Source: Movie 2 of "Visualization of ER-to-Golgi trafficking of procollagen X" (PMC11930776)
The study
The authors study how the short-chain, network-forming collagen type X moves through the early secretory pathway of cultured human cells, using live-cell imaging of a fluorescently tagged procollagen X and tests of candidate transport factors.

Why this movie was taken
It is part of the basic live description of tagged procollagen X. HT-1080 human sarcoma cells transiently express GFP-COL10A1 (green; procollagen X with a cysteine-free GFP in its N-telopeptide region) and Golgi-BFP (blue; marks the Golgi apparatus). Ascorbic acid was added to induce export of procollagen from the ER, and the Golgi region was then photo-bleached before filming. Single panel, confocal microscope (63x oil objective, 37°C), one image every 1.5 s; the printed clock runs from 0.0 to 13.5 s, with zero chosen by the authors and not the moment of ascorbate addition or bleaching. The caption mentions arrows, which are author annotations; none is visible in the first and last frames. Scale bar 2 µm.

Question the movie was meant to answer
How do the GFP-COL10A1 structures behave over time relative to the Golgi marker?

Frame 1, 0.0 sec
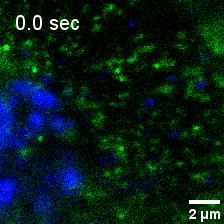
The HT-1080 cell is making procollagen X, and this frame catches the cargo spread through the early secretory pathway. From other work, three α1(X) chains assemble in the ER and fold into a triple helix stabilised by proline hydroxylation, which needs ascorbate. Folded trimers then leave at COPII-coated ER exit sites for the Golgi. Collagen X's helical domain is a little under half the length of a fibrillar one, at 463 residues [PMC6923838] against 1014 in collagen I [PMC4450265]. That is still long beside a typical 60–90 nm COPII vesicle [PMC10511052], so how it is carried is a real question. The movie probes whether GFP-COL10A1 structures stay put, move, or meet Golgi membranes.

At present, GFP-COL10A1 fills faint, patchy and short elongated structures across the cytoplasm, probably ER, with a few brighter puncta that could be exit sites, carriers or local ER accumulations. Golgi-BFP marks large, clustered Golgi elements, plus small, separate peripheral spots that may be Golgi fragments or carriers. The main Golgi holds little GFP, but bleaching makes this uninformative about its prior cargo load; it does provide a dark background for detecting arrivals. A few GFP puncta already lie among or beside the Golgi elements, though one frame cannot show whether they have just arrived, are passing, or merely overlap.

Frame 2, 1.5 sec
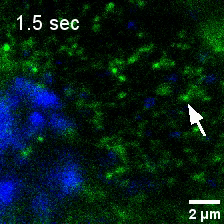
The ER-like GFP-COL10A1 structure in the peripheral cytoplasm is being reshaped, and a brighter spot of procollagen X now stands out on its Golgi-facing edge, where the authors' arrow points. At 0.0 s this cargo formed a diffuse arc beside a small Golgi-BFP element. By 1.5 s the arc has become a broader patch with a compact focus at one corner, still apparently continuous with it. Cargo may be gathering at an exit site or a carrier may be starting to bud, but an ER tubule shifting or tilting into focus would look the same.

The neighbouring BFP element lies about 0.7 µm farther from the focus, if it is the same one. That is roughly 0.5 µm/s outward, compatible with motor-driven transport along microtubules, and it leaves the focus without detectable Golgi marker. Most other GFP puncta and the main Golgi barely shift, so the change is local rather than whole-cell drift, and no cargo arrival at the main Golgi is evident.

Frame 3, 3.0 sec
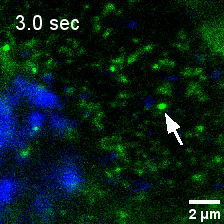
A compact procollagen X carrier appears to have left the ER-like patch and travelled toward the main Golgi. The corner focus is gone from the patch, which remains behind with its diffuse GFP-COL10A1, while a bright punctum now lies about 1.6 µm away on the Golgi side. If they are the same object, it averaged roughly 1.1 µm/s, too fast and directed for likely diffusion and within the range of dynein-driven ER-to-Golgi carriers in other cells. This favours the budding reading over a tilting ER tubule, although a different carrier entering focus cannot be excluded. Its greater brightness may reflect compaction of cargo or better focus.

The carrier has no detectable Golgi-BFP and sits beside, not on, a small BFP element, so no fusion is shown. Closer in, a GFP punctum just outside a main Golgi element has gone, and one now overlaps that element's edge about 0.7 µm away, possibly the same cargo making contact.

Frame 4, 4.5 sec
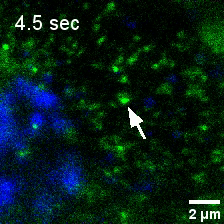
The procollagen X carrier keeps moving toward the main Golgi and bypasses a smaller Golgi-marked element on the way. The bright GFP-COL10A1 punctum is now about 2.5 µm farther along, roughly 1.6 µm/s if it is the same object. This second fast step in the Golgi direction strengthens the case for microtubule transport, probably by dynein. The donor-like ER patch stays behind with its diffuse cargo, as expected if the carrier has detached.

The straight path between the two positions runs almost across the centre of the small BFP element, which keeps its place and gains no GFP, while the carrier gains no visible BFP. Lasting fusion there looks unlikely, though a brief contact between frames, or a pass above or below it, would be missed. The carrier now abuts a diffuse GFP patch that was already present, probably ER it is passing, and remains nearly 4 µm short of the main Golgi. The punctum at the Golgi element's edge persists there, consistent with attachment but not proof of cargo delivery.

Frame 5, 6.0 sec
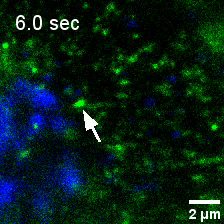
The procollagen X carrier makes its fastest step yet and closes on the main Golgi. The bright GFP-COL10A1 punctum is now about 2.8 µm farther along, roughly 1.9 µm/s if it is the same object, and about 1.3–1.5 µm from the nearest large Golgi-BFP elements. A third quick step Golgi-ward fits sustained microtubule transport, probably by dynein. The diffuse patch it abutted at 4.5 s stays behind, supporting the view that it was ER being passed.

The carrier is slightly elongated along its path, and a faint GFP strand about 2 µm long lies behind it. This could be a drawn-out membrane tail, but similar weak ER-like signal already lay along this route, so an ER tubule is the likelier reading. The carrier still shows no detectable BFP, and small Golgi elements nearby gain no clear GFP, so delivery is not yet shown. The punctum on the main Golgi element also persists. Far out in the periphery, a bright punctum shifts about 0.7 µm away from the Golgi if it is the same object, so other cargo structures can move too, and not only inward.

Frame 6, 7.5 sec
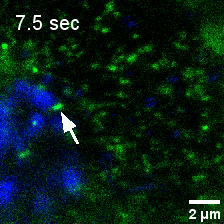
The procollagen X carrier reaches the main Golgi, and its GFP-COL10A1 signal now abuts the tip of a large Golgi-BFP element, slightly overlapping its edge. The step was about 1.5 µm, or roughly 1.0 µm/s, against 1.9 µm/s before. The carrier may have slowed or stopped on arrival, perhaps through capture by Golgi tethers, but 1.5 s sampling cannot time the stop. The cargo remains a compact, slightly elongated body and has not spread into the Golgi element, so this looks like contact or docking, not yet fusion.

The faint GFP strand stayed behind, now separated from the carrier by more than 1 µm, which favours an ER tubule over a tail still attached to it. The earlier punctum on a neighbouring Golgi element now overlaps BFP more fully, consistent with closer association or a small shift in depth. Far out in the periphery, the punctum that had shifted outward comes back about 0.6 µm, close to where it was at 4.5 s. That is a back-and-forth excursion, not a second run toward the Golgi.

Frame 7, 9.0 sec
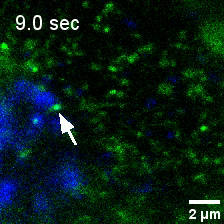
The procollagen X carrier has stopped at the main Golgi. Its GFP-COL10A1 body shifted only about 0.1 µm in 1.5 s, against roughly 1.5 µm in the step before, so the run has ended at the tip of this Golgi-BFP element, as expected if Golgi tethers hold it or its motor has disengaged. Its core is slightly rounder, and a faint GFP extension points along the Golgi edge. That could be early membrane or cargo continuity, but it is barely above noise. Most cargo remains compact, so docking still fits better than completed fusion.

The earlier punctum on the neighbouring element now sits near the centre of its BFP signal, strengthening the case for a stable association, though overlap in depth remains possible. Farther out, a new bright GFP punctum appears on the Golgi-facing side of an ER-like patch, perhaps cargo gathering for export or a carrier entering focus. The distant peripheral punctum moved only about 0.1 µm, so sustained transport there is unsupported.

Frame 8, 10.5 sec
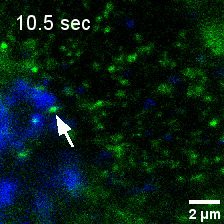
The procollagen X carrier stays at the main Golgi but is not rigidly fixed there. Its GFP-COL10A1 body creeps about 0.25 µm along the edge of the Golgi-BFP element, in the direction of the earlier faint extension, while the neighbouring cargo-bearing element barely moves. That suits a flexible tether or slow sliding on the membrane. The cargo remains compact and the extension has not grown, so fusion is still not shown.

A second carrier may now be heading inward. The punctum beside the ER-like patch is gone, the patch remains, and an elongated bright body lies about 1.1 µm closer to the Golgi, among the faint ER-like strands along the first carrier's route. If they are the same object, it averaged about 0.8 µm/s, perhaps on a shared microtubule track; local brightening of an ER tubule could look the same.

The distant peripheral punctum shifts roughly 0.7 µm outward, so cargo structures there do not all move steadily Golgi-ward.

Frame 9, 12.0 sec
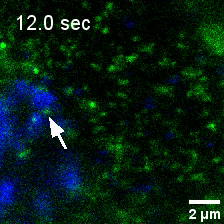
The procollagen X carrier loses about half of its GFP-COL10A1 signal at the main Golgi, the first abrupt change here that could mean cargo delivery. What remains is a faint spot, only slightly broader than before, displaced about 0.5 µm deeper into the gap between the large Golgi-BFP element and its cargo-bearing neighbour. The loss follows a milder fade, roughly a fifth, while the carrier sat docked from 7.5 to 10.5 s. Fusion, with procollagen spreading into a Golgi cisterna, would produce this, and so would a carrier sliding out of focus.

The large Golgi element shows no clear GFP rise; had the lost cargo spread through it in this plane, a rise should have been detectable. Around the neighbouring element, on the side facing the gap, GFP is slightly higher, but too little area is free of the carrier to be sure. General bleaching is unlikely, because other puncta stay bright. The neighbouring element's own punctum dims by about a fifth, within the range it has shown before, so it says little about focus.

The possible second carrier rounds up into a bright spot, with its brightest part about 0.5 µm nearer the Golgi. At roughly 0.3 µm/s, this slower step fits a pausing carrier, but also cargo collecting within an ER tubule.

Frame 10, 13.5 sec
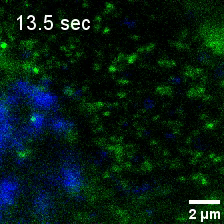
The procollagen X carrier is no longer detectable as a body at the main Golgi, and diffuse GFP-COL10A1 now lies over the neighbouring Golgi element, on the side facing the gap into which the carrier had moved. GFP there, measured outside the resident punctum, is about 34 units against 21 at 10.5 s and about 17 before the carrier arrived. The haze accounts for roughly half of the docked carrier's signal. The large Golgi element shows no such rise. This is what fusion, or cargo release into the neighbouring element, would look like, and it is the best evidence for delivery in the movie. It is not proof: a carrier that has slipped slightly out of focus would also give a broad, dim haze.

The neighbouring element's punctum brightens again, at most slightly above its earlier range. This argues against a focus change shared by the whole region. Its brightening could include cargo from the carrier, last seen about 1 µm away, but no transfer between the two is visible and the punctum has dimmed and recovered before.

The suspected second carrier has also lost its bright core, leaving a faint strand whose brightest part lies about 0.5 µm farther from the Golgi. This weakens the inward-carrier reading and favours cargo shifting in an ER tubule. The best-supported event is thus one fast, BFP-negative carrier reaching the Golgi and dispersing there.

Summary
The HT-1080 cell folds procollagen X in the ER, and from other work, ascorbate-dependent trimers leave at COPII exit sites for the Golgi. At 0.0 s, GFP-COL10A1 lies in patchy, probably ER structures and scattered puncta. At 1.5 s, cargo forms a compact focus at the Golgi-facing corner of one peripheral patch. By 3.0 s, a bright carrier has apparently left, while the patch stays behind. The carrier then runs inward, covering about 6.7 µm between 3.0 and 7.5 s (about 1.5 µm/s), which suggests microtubule transport, probably by dynein. It passes a small Golgi-BFP element without lasting contact and reaches the tip of a large one at 7.5 s. It stops there, creeps slightly and fades by about a fifth by 10.5 s, loses half of the remaining signal at 12.0 s while moving into the gap beside a neighbouring Golgi element, and is gone as a body at 13.5 s. By then diffuse GFP has risen on the gap-facing side of that neighbour. Fusion and spreading of cargo would explain this, but so would a carrier slipping out of focus. A second, smaller punctum meets that same neighbouring element by 3.0 s and stays on it to the end. Most other cargo shifts only locally, and one peripheral punctum moves back and forth, so the long run is exceptional here.

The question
The movie answers partly. It shows that GFP-COL10A1 structures behave differently from one another: most stay near their starting places, while one compact carrier without detectable Golgi-BFP travels to the main Golgi (3.0–7.5 s) and remains in contact with it (7.5–10.5 s). A nearby punctum makes a shorter move of about 0.7 µm onto a Golgi element (1.5–3.0 s) and then overlaps it for at least 10 s. The repeated directed steps support the carrier's identity as one object, although 1.5 s sampling leaves gaps. Departure from the ER patch (1.5–3.0 s) is likely, but no ER or exit-site marker confirms it. Delivery is likely but unproven: as the carrier disappears (12.0–13.5 s), GFP about doubles over one side of the neighbouring Golgi element relative to its level before arrival, while the large element shows no clear rise. One carrier cannot establish the usual route or its frequency.

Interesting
1. The carrier bypasses a small Golgi-BFP element (3.0–4.5 s) but stops at a large one. Small elements may lack the tethers or identity needed for capture. Confidence is moderate for the bypass, low for the cause. Test: faster volumetric imaging with cis-Golgi, ERGIC and tether markers, plus tether depletion.

2. The carrier stays compact at the Golgi for at least 3 s, then disperses within about 3 s, and GFP appears over the neighbouring element and not the large one it first touched. This could be docking, a short move and then fusion. The smaller punctum, by contrast, stays compact on that same element for over 10 s, so contact need not lead to quick dispersal. Confidence is high for the pause, moderate for the local GFP rise, low for fusion. Test: rapid z-stacks with Golgi GFP quantified, or SNARE inhibition, which should prolong docking if fusion ends it.

3. Faint GFP strands lie along the carrier's route, and an elongated body brightens there at 10.5 s before fading by 13.5 s. The ER and transport may share a microtubule track, or cargo may shift within an ER tubule. Confidence is low. Test: image ER and microtubule markers together, with nocodazole or dynein inhibition.

